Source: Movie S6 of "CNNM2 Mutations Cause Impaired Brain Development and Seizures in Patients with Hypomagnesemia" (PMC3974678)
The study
The authors look for CNNM2 mutations in patients with low blood magnesium, seizures and intellectual disability, and test what the gene does using magnesium transport assays in cultured cells and morpholino knockdown of its two zebrafish counterparts, cnnm2a and cnnm2b.

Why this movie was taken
It is a representative recording for one condition of the spontaneous contraction assay, in which complete body contractions per embryo are counted over 30 s as an indicator of motor neuron activity. Embryos at 25 hours post-fertilization had been co-injected at the one- to two-cell stage with 8 ng of cnnm2b morpholino (blocks translation) and 50 pg of cRNA encoding mouse CNNM2 with the patient mutation p.Glu357Lys. Companion movies show control morpholino and cnnm2b morpholino alone. Single panel, stereomicroscope with colour camera, about ten embryos in view, no fluorescent marker. No clock or scale bar is printed; frame interval and playback speed are not stated.

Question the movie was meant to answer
Do these embryos make spontaneous body contractions, and how often does each one do so?

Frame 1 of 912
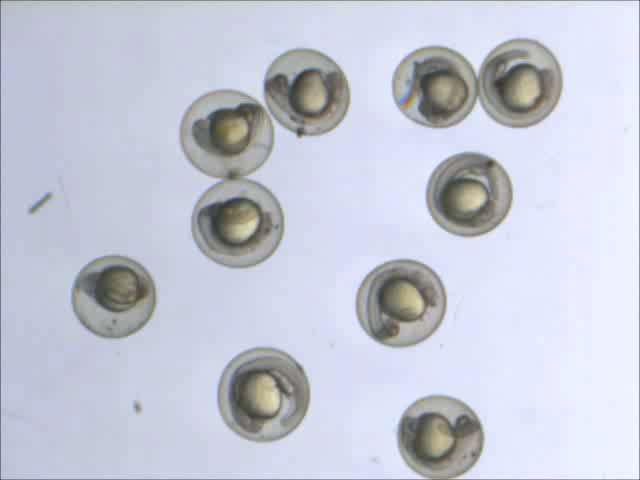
Ten zebrafish embryos, about a day old and still inside their chorions, are being used as readouts of the earliest spinal motor circuit. From other work, spontaneous coiling begins near 17 hours, peaks about two hours later and is waning by 25 hours. It needs no brain: pacemaker-like spinal interneurons, coupled to motor neurons through gap junctions, depolarize periodically, and the motor neurons drive trunk muscle through acetylcholine, bending the body to one side.

The experiment asks whether this output depends on CNNM2, a membrane protein involved in magnesium handling. The morpholino blocks translation of the embryos' own cnnm2b, while the injected RNA supplies mouse CNNM2 carrying p.Glu357Lys. If the mutant protein works, contraction rate should move toward that of control embryos; if not, it should stay like cnnm2b knockdown alone.

At this moment all ten have an intact, rounded yolk with the head and trunk wrapped around it, and tails have lifted away from the yolk in several, leaving fluid-filled space in which to bend. Body axes lie at different angles, so contractions will be easier to see in some than others. One still frame cannot separate a coil in progress from a resting or misshapen curve, so motor activity is not yet known.

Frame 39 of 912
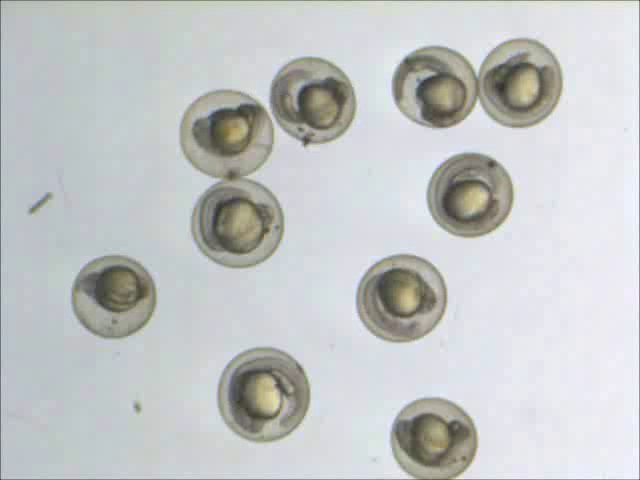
Spinal motor circuits are firing in most of these embryos: seven of the ten change body posture over this interval, while three, including the one with its tail folded against the yolk, hold still. The movements are not synchronous. One embryo of the touching upper pair swings its tail off the yolk early and then rests; its neighbour across the gap whips its tail around slightly later and turns its yolk; another bends only well afterwards. Nearby debris stays put, so a knock to the dish is unlikely, and each embryo is probably driven by its own spinal pacemaker.

The bends push the body against the chorion, rolling or shifting it in several cases, so motor neurons evidently reach working trunk muscle. Tails often settle in a new position, so a changed posture may reflect one coil or several. Activity alone does not show rescue; low magnesium could even raise neuronal excitability, so counts against both companion groups are needed.

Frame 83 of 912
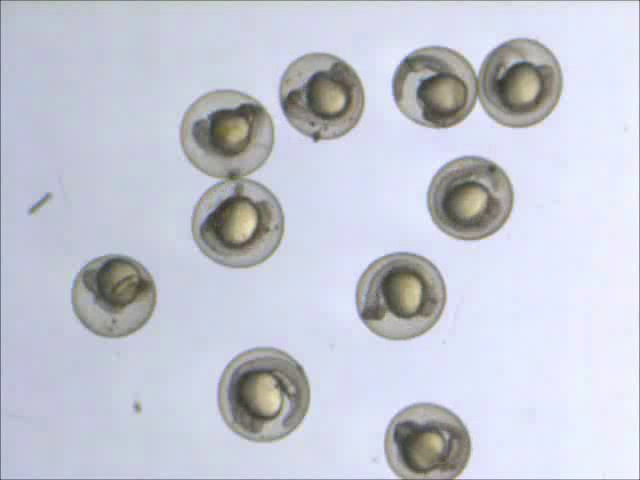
The spinal circuits keep producing bouts of coiling. The right member of the upper right pair finishes a bend by about frame 50, and the embryo nearest the centre snaps its trunk into a tight coil beside the yolk around frame 53. The debris-bearing, far-left and lowermost embryos then move within about 10 frames of one another, and two more change tail posture only at the end: the lower member of the touching left pair, and the one below the upper right pair. Unattached debris stays put, so the near-coincidence of three separated embryos probably reflects independent pacemakers rather than a knock to the dish.

The lowermost embryo was already tightly folded when the interval began; its tail now swings free and around the yolk, turning the body, which is probably release of that coil rather than a new one. The debris-bearing embryo folds its tail beside the yolk and shifts its chorion, evidence of forceful trunk contraction. If the 912 frames span the 30 s assay, the central embryo stays folded for about 1 s, which fits single coils of roughly that length known from other work. The left member of the upper right pair and the lower-left embryo stay still, and the upper left-pair member shifts its tail only slightly; so short a pause cannot reveal paralysis or a low rate.

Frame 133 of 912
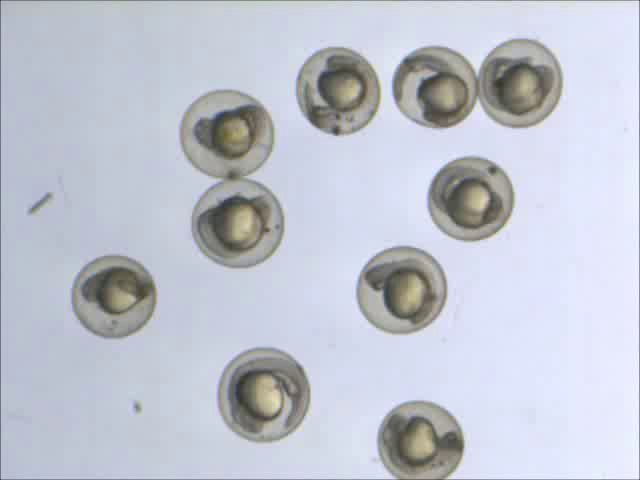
Spinal motor circuits drive most of the movement in four embryos: the debris-bearing one, the one below the upper right pair, the one nearest the centre and the lowermost. The central embryo ends one contraction and starts another: its folded tail opens around the yolk by about frame 97, rests, then snaps into a second tight coil around frame 115. That is roughly 60 frames after its last coil, or 2 s at an assumed 30 frames per second, the first hint of repeated pacemaker firing. The lowermost embryo coils abruptly near frame 107 and stays folded. The debris-bearing embryo bends twice in close succession and rolls its chorion toward its neighbour. In other work, double coils, one side then the other, appear around 24 hours as glutamatergic inputs join the circuit (PMC8492062, PMC4179717), but side cannot be judged reliably here.

Near the end, the right member of the upper right pair, the far-left embryo and the lower member of the left pair also shift posture, and the upper left-pair member just starts to turn its yolk. Their similar timing is probably coincidence, since loose debris stays still. The other upper-right embryo and the one with its tail curled beside its yolk at lower left show only a quiet interval; a low rate would need the full count.

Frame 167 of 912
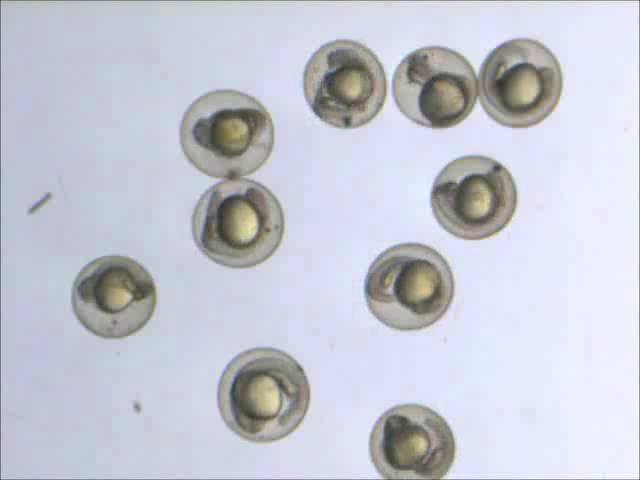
The left member of the upper right pair, quiet over the previous interval, now coils: its trunk whips into a tightly foreshortened posture within a few frames, the yolk turns, and the new posture largely persists. Its spinal circuit was evidently between bursts, so that earlier stillness was not paralysis. Its touching neighbour moved first and then rested; mechanical triggering is conceivable, but embryos in no contact with others also coil.

The upper left-pair member makes its first clear contraction. Within about 12 frames its trunk bends, its yolk rotates and its folded tail partly opens, then it drifts back toward its old posture. Its chorion hardly moves meanwhile, so its own muscle probably did the work rather than a push from its neighbour. The lower-left embryo also turns its tail and yolk abruptly near frame 137 and partly recovers, a partial bend. Both circuits can therefore reach muscle, however rarely they fire.

The central embryo re-extends its tail beside the yolk, then holds still for the last third of the interval, which fits a burst of motor neuron firing followed by silence. The lower member of the left pair rolls its yolk and settles, the embryo below the upper right pair turns, and the lowermost releases its fold and swings its tail around the yolk. The debris-bearing embryo folds its trunk only at the end. Rates look uneven among siblings, perhaps from variable injection dose or development.

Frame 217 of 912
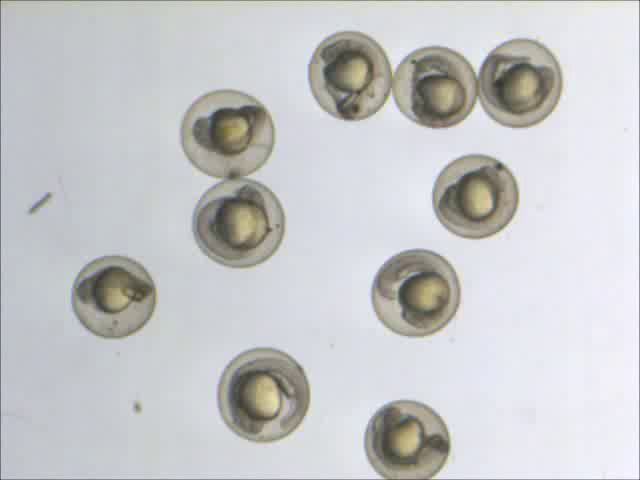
Seven of the ten spinal circuits fire in this interval, and the central embryo shows one fairly complete contraction cycle. Its trunk pulls into a compact coil while the yolk rotates, then the tail unfolds above the yolk and the chorion rolls slightly. That recovery suggests trunk muscle relaxes once motor drive stops. At an assumed 30 frames per second, it takes about 1.5 s.

The embryo below the upper right pair moves, pauses, then bends again, which fits separate bursts of pacemaker activity. The debris-bearing embryo coils and pushes its chorion against the left member of that pair, which whips its tail back over the yolk at about the same time. Contact could have contributed, but a spontaneous burst is equally plausible. The pair's right member follows, while the lower member of the left pair stays still until a late, abrupt turn.

The upper member of the left pair and the lower-left embryo remain quiet, and the far-left one barely shifts its tail, so output remains uneven among siblings.

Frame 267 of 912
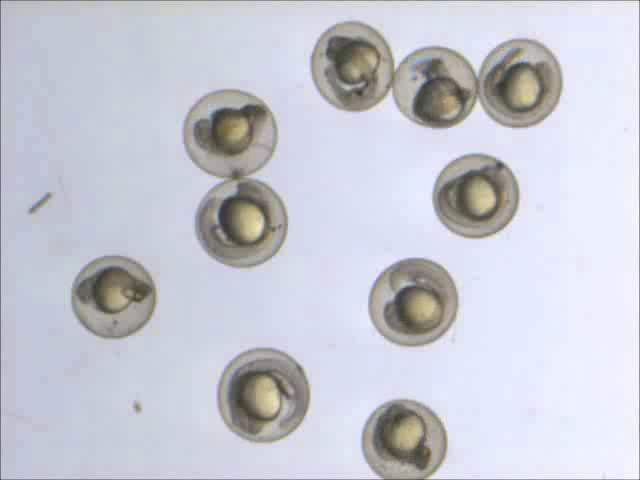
The central embryo's spinal circuit fires again soon after its last cycle: its trunk pulls abruptly into a tight coil over the yolk, then unfolds more slowly as the chorion rolls. The whole cycle lasts about a second at the assumed 30 frames per second. The recurrence fits periodic bursts separated by muscle relaxation. The lowermost embryo shows a comparable cycle: its tail, held folded as the interval begins, swings open around the yolk, rests extended, then folds into a new coil at the end. The first of these movements is probably relaxation and should not be counted as a contraction.

The right member of the upper right pair folds its tail out of view and re-extends it. The debris-bearing embryo and the pair's left member make their sharp bends only late, so activity remains staggered. The lower member of the left pair turns early and then rests; its upper neighbour's slight chorion shift is probably passive and should not count as a contraction.

The far-left and lower-left embryos hold still, and the one below the upper right pair barely moves. The lower-left one has made only a partial bend so far, which suggests a low rate but cannot separate weak motor drive from weak neuromuscular transmission.

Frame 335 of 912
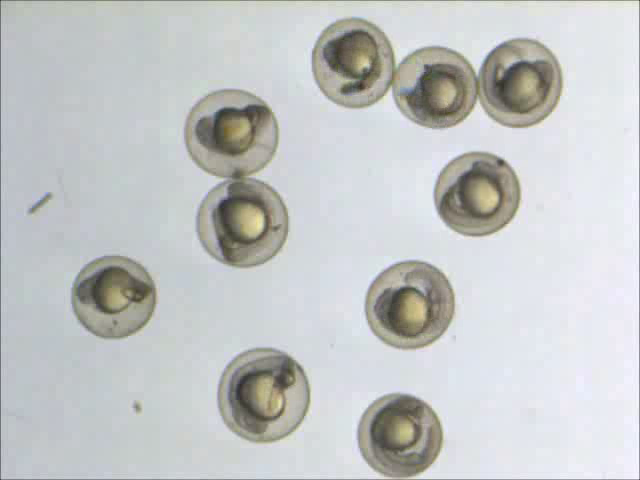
The lower-left embryo's spinal circuit finally fires, giving its first clear full coil: within about a dozen frames its tail pulls from beside the yolk into a compact fold and the yolk deforms. Its motor neurons can therefore drive trunk muscle, so failed neuromuscular transmission no longer explains its long quiet and infrequent pacemaker bursts become likelier. The tail stays folded to the end, through sustained contraction or because the chorion holds it.

The central embryo, at rest for the first third, contracts tightly and then unfolds in roughly a second at the assumed frame rate, much like its earlier cycles. The lowermost embryo whips its tail around and re-extends it, shifting its chorion. The debris-bearing embryo, both members of the upper right pair, the embryo below them and the lower member of the left pair also bend, at staggered times.

The far-left embryo and the upper left-pair member remain still, so eight of ten are active here, but rates are clearly uneven.

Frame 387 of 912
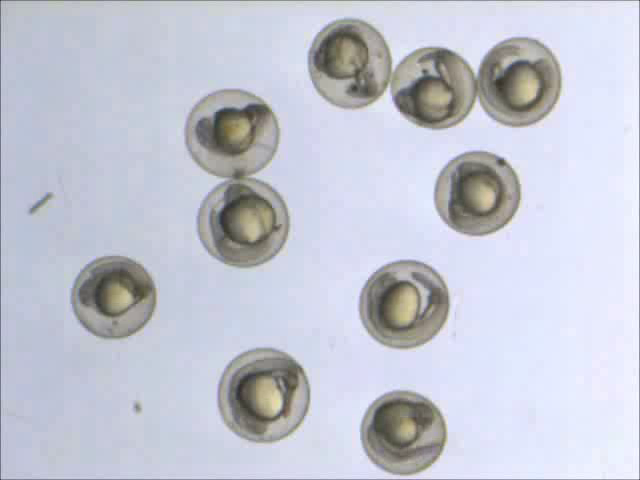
Nine of the ten spinal circuits drive movement in this interval. The far-left embryo, still over the previous two intervals, shifts its tail and turns its yolk only in the last few frames. Its motor output is therefore sparse rather than absent, although this could be just the start of a coil.

The lower-left embryo gradually unfolds its tail, leaving a gap beside the yolk. This is probably trunk muscle relaxing after its first full coil rather than a new contraction, and it should not be counted twice. It also weakens the idea that the chorion alone held the fold.

The central and lowermost embryos each coil compactly and then re-extend, moving their chorions. The debris-bearing embryo and both upper-right pair members bend early, the right member recovering fastest. The embryo below that pair and the lower left-pair member wait, then turn abruptly, so firing remains staggered.

The upper left-pair member alone stays quiet, again without a coil, even though its touching neighbour moves.

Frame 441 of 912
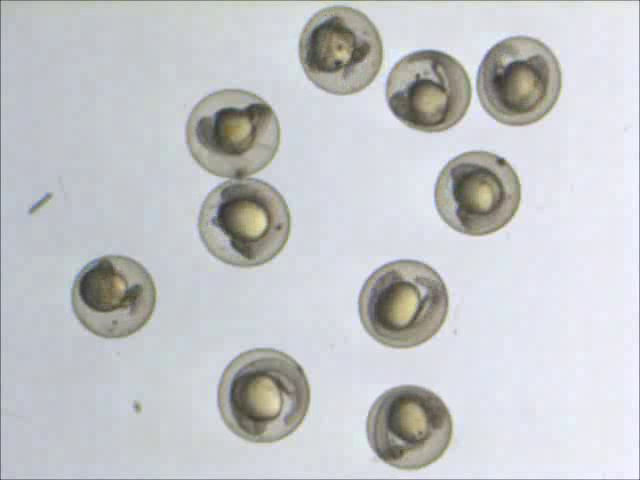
The far-left embryo's spinal circuit now drives a clear full coil: after holding still for about half the interval, its trunk contracts abruptly and the yolk rotates, then the tail opens on the opposite side. Because that pause separates this coil from its small tail shift just before, the earlier shift was not simply this coil beginning. Its output is sparse, but its trunk muscle can respond strongly.

The central embryo repeats its cycle, coiling tightly and re-extending in just over a second at the assumed frame rate. The lowermost embryo bends strongly mid-interval and shifts its chorion. The debris-bearing embryo coils twice in quick succession and rolls away from its neighbour, and the pair's right member bends mid-interval. The embryo below that pair and the lower left-pair member make their sharpest turns late.

The lower-left embryo, whose fold had been loosening slowly, snaps its tail back to the extended resting position within a few frames around frame 401, then rests. So abrupt a return looks less like relaxation alone; the chorion may have released the tail, or a brief opposite bend may have thrown it clear. The upper right pair's left member now pauses, its chorion moving only passively. The upper left-pair member rests too, with no second coil since its single contraction.

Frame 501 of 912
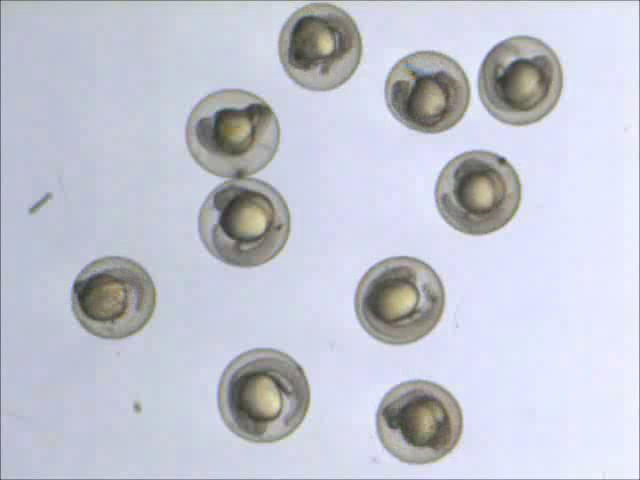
The far-left embryo's spinal circuit has moved from sparse output to a burst. After its last coil it sweeps its tail down and then up beside the yolk, pulls into a tight coil late on, and reopens by the end. Repeated bends this close together suggest its pacemaker drive comes in clusters, so a rate taken from its earlier silence would have been too low. Alternating double coils could also contribute, but side cannot be judged.

The central embryo rests for about 20 frames, coils tightly, then unfolds almost to its starting posture in roughly a second at the assumed frame rate, consistent with muscle relaxing once drive stops. The lowermost embryo swings its tail open early, rests, then coils again near the end, shifting its chorion. The lower left-pair member flips its tail under the yolk early, then rests. The debris-bearing embryo, the embryo below the upper right pair and that pair's left member bend mainly late.

The pair's right member turns its yolk mid-interval and settles, while the lower-left embryo stays quiet. The upper left-pair embryo shifts its tail slightly, perhaps a twitch, but does not coil.

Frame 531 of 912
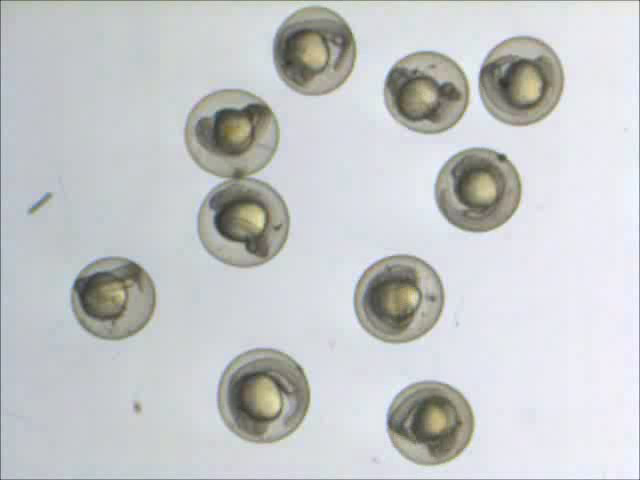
The far-left embryo's spinal circuit continues its burst: the tail it had just reopened pulls into a tight fold above the yolk within about 10 frames, then relaxes more slowly toward the opposite side. That strengthens the idea of clustered pacemaker drive after a long silence.

The central embryo rests until the last few frames, then snaps into a compact coil. This comes about 60 frames after its previous coil, or roughly 2 s at the assumed frame rate. Such pacing seems brisk for an age when coiling normally wanes, but only counts against the companion groups can test that.

The left member of the upper right pair unfolds its tail fully before contracting again, so these are probably separate bursts. Its right neighbour turns mid-interval, as does the lower left-pair member, abruptly. The uppermost and lowermost embryos bend and roll their chorions.

The embryo below the upper right pair barely moves, while the lower-left and upper left-pair embryos stay quiet.

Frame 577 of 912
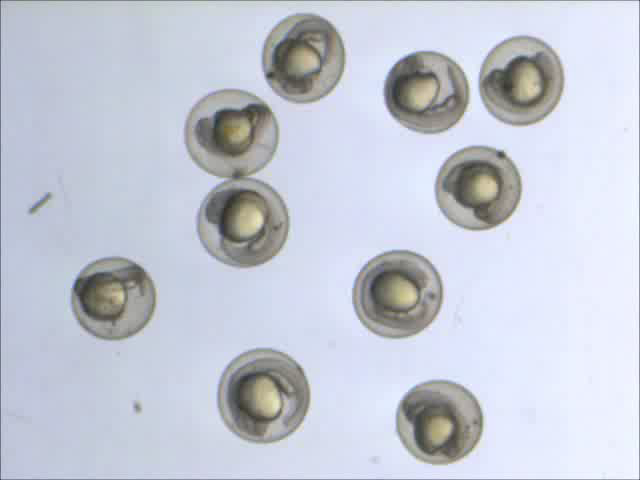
Motor drive switches off in several embryos here, and their trunks relax. The central embryo and the lower left-pair member begin tightly folded and unfold over about 15 to 25 frames, under a second at the assumed frame rate. The left member of the upper right pair swings its folded tail to a second tight fold below the yolk before it unfolds, so it may contract once more first. All three then lie fairly quiet, tails extended around the yolk, as expected once motor neurons fall silent; the unfolding should not be counted as new coils.

Other circuits fire as these rest. The embryo below the upper right pair, quiet for most of the interval, pulls into a compact coil in the last 15 frames or so. The pair's right member turns early, pauses and folds again near the end, while the debris-bearing embryo rolls its chorion, then bends late. The lowermost embryo opens early, rests, and coils late.

The far-left embryo holds still, so its burst has probably ended, as expected for clustered pacemaker activity. The lower-left and upper left-pair embryos remain quiet.

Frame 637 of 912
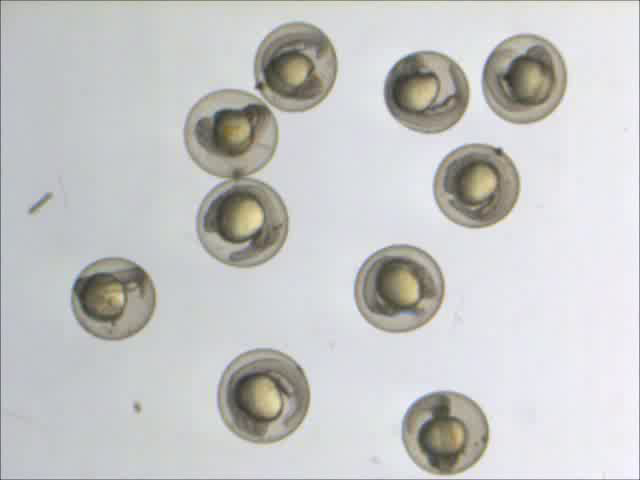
The central embryo's spinal circuit is firing almost rhythmically. Its trunk pulls into a tight coil soon after the interval begins, unfolds around the yolk over roughly 20 frames, rests, and snaps into another coil at the end. With the coil that began near frame 527, that makes three onsets about 55 frames apart, or some 1.8 s at the assumed frame rate. Such regularity fits a pacemaker with a fairly fixed recovery time between bursts.

The embryo below the upper right pair only relaxes from its last coil and then rests. The pair's right member turns its yolk early and goes quiet. The lowermost embryo keeps time too, if more slowly: it re-extends early, rests, and coils at the end, about 70 frames after its last coil. The lower left-pair member shifts its tail mainly late.

The debris-bearing embryo bends at the start and again at the end, finally rolling its chorion close to the upper left-pair embryo, which stays at rest. The pair's left member and the far-left and lower-left embryos also stay still, so the far-left embryo's burst has ended and sibling rates remain very uneven.

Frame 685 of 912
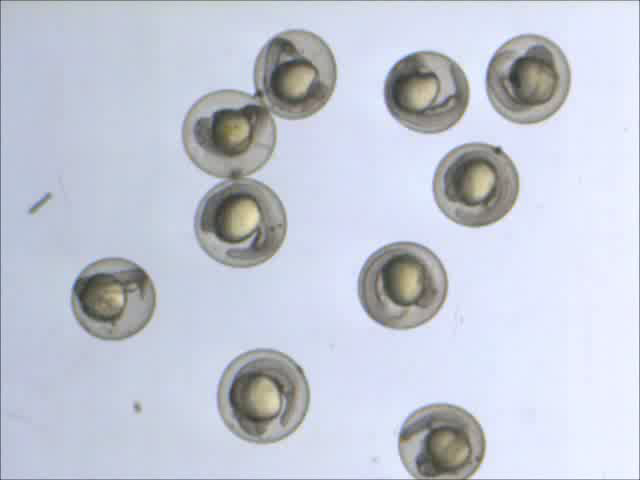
The central embryo's motor neurons fall silent and its trunk muscle relaxes: the tail it had just coiled swings out beside the head end and settles around the yolk within about 30 frames, then stays put. No new coil has started by the end, nearly 50 frames on, which is still within the 52 to 57 frame spacing of its last three onsets.

The lower-left embryo, at rest since its tail re-extended around frame 401, moves again in the last dozen frames, turning its yolk and shifting its tail. Its circuit is therefore still active but fires rarely; this is a partial bend so far, much like the one near frame 137, and perhaps the start of a coil.

The debris-bearing embryo coils early and reopens with its tail on the other side. The lowermost completes its coil, stays folded, then abruptly opens at the end. The embryo below the upper right pair and the pair's right member make modest mid-interval turns. The pair's left member, the far-left and the upper left-pair embryo stay quiet.

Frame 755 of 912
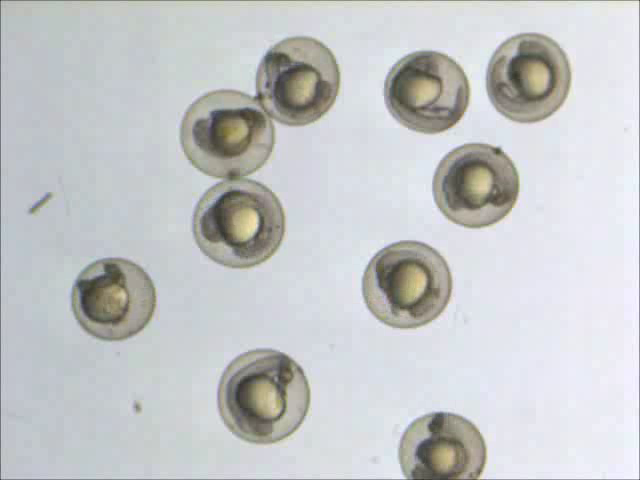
The lower-left embryo's spinal circuit drives its second clear full coil: after a short pause following its partial bend, its tail sweeps up and folds over the yolk within about a dozen frames. The first came roughly 420 frames, or 14 s at the assumed frame rate, earlier, so its pacemaker rarely drives a full coil. The tail again stays folded, probably through slow relaxation or confinement.

The far-left embryo, quiet for nearly 200 frames, coils abruptly around mid-interval, opens on the other side and bends again by the end. This second cluster after a long silence strengthens the case for bursting motor drive.

The central embryo coils at both ends of the interval, some 60 frames apart, with relaxation and rest between, keeping its near-regular pacing. The lower left-pair member also coils twice. The upper right pair's members coil early, almost together, and re-extend; the embryo below contracts only late. The debris-bearing embryo sweeps its tail and coils, while the lowermost coils near frame 711 and stays folded for most of the interval.

The upper left-pair embryo does not coil; its slight tail and chorion shifts late on may be passive or a twitch.

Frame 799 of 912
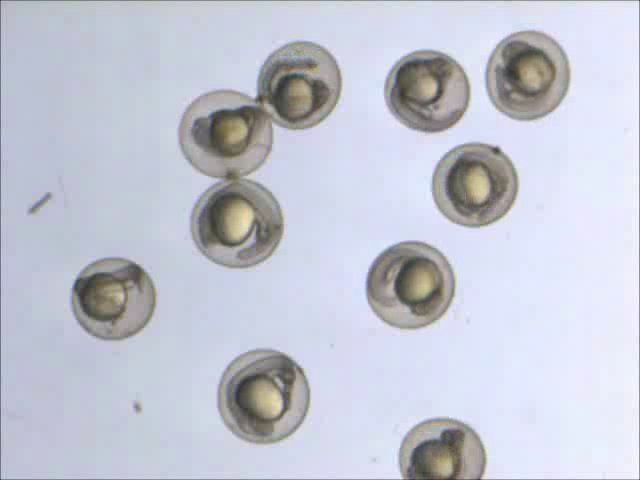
Motor drive ends in several embryos and their trunk muscle relaxes. The central embryo's latest tight coil opens over about 30 frames until its tail lies extended beside the yolk, and no new coil has begun by the end. The lower left-pair member likewise swings its tail off the yolk early and then rests, and the far-left embryo settles after a small early shift.

The left member of the upper right pair shows a brief, complete cycle: from an extended rest its trunk folds sharply, then re-extends by about 20 frames later, around 0.7 s at the assumed frame rate. Its right neighbour turns mid-interval. The embryo below relaxes, then turns its yolk again late, and the lowermost sweeps its tail and coils. The debris-bearing embryo waits until the last 10 frames or so to bend.

The lower-left embryo's fold opens only slightly, resembling the slow recovery after its first coil. The upper left-pair embryo stays at rest though its neighbours move, so contact alone does not reliably trigger it.

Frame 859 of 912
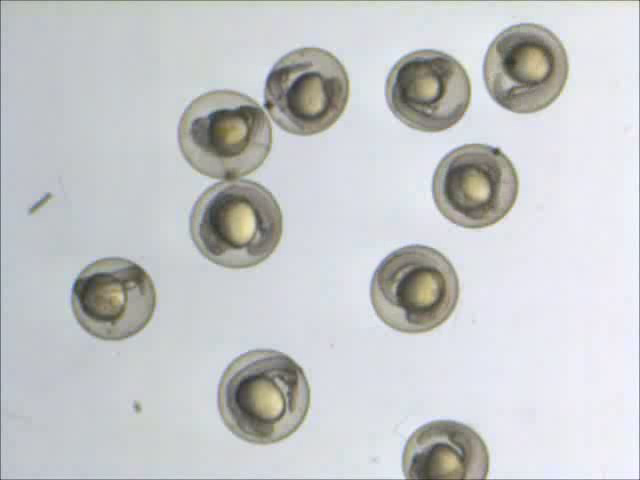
The central embryo's spinal pacemaker fires again: from an extended rest its trunk snaps into a tight coil over the yolk around frame 819, stays folded for about 20 frames, then reopens as muscle relaxes. That is roughly 60 frames after its last onset, or 2 s at the assumed frame rate, so its near-regular pacing persists.

The debris-bearing embryo follows the bend it had just begun with a second one, contracting tightly by frame 819, then unfolding its tail more slowly to the other side and rolling its chorion. The upper right pair's right member bends early and re-extends. The embryo below sweeps its tail out beside the yolk and wraps it back, while the lowermost whips its tail across mid-interval. The lower left-pair member rests, then bends late.

The lower-left embryo's tail only drifts further from the yolk, probably slow relaxation rather than a third coil. The far-left embryo, the upper right pair's left member and the upper left-pair embryo pause.

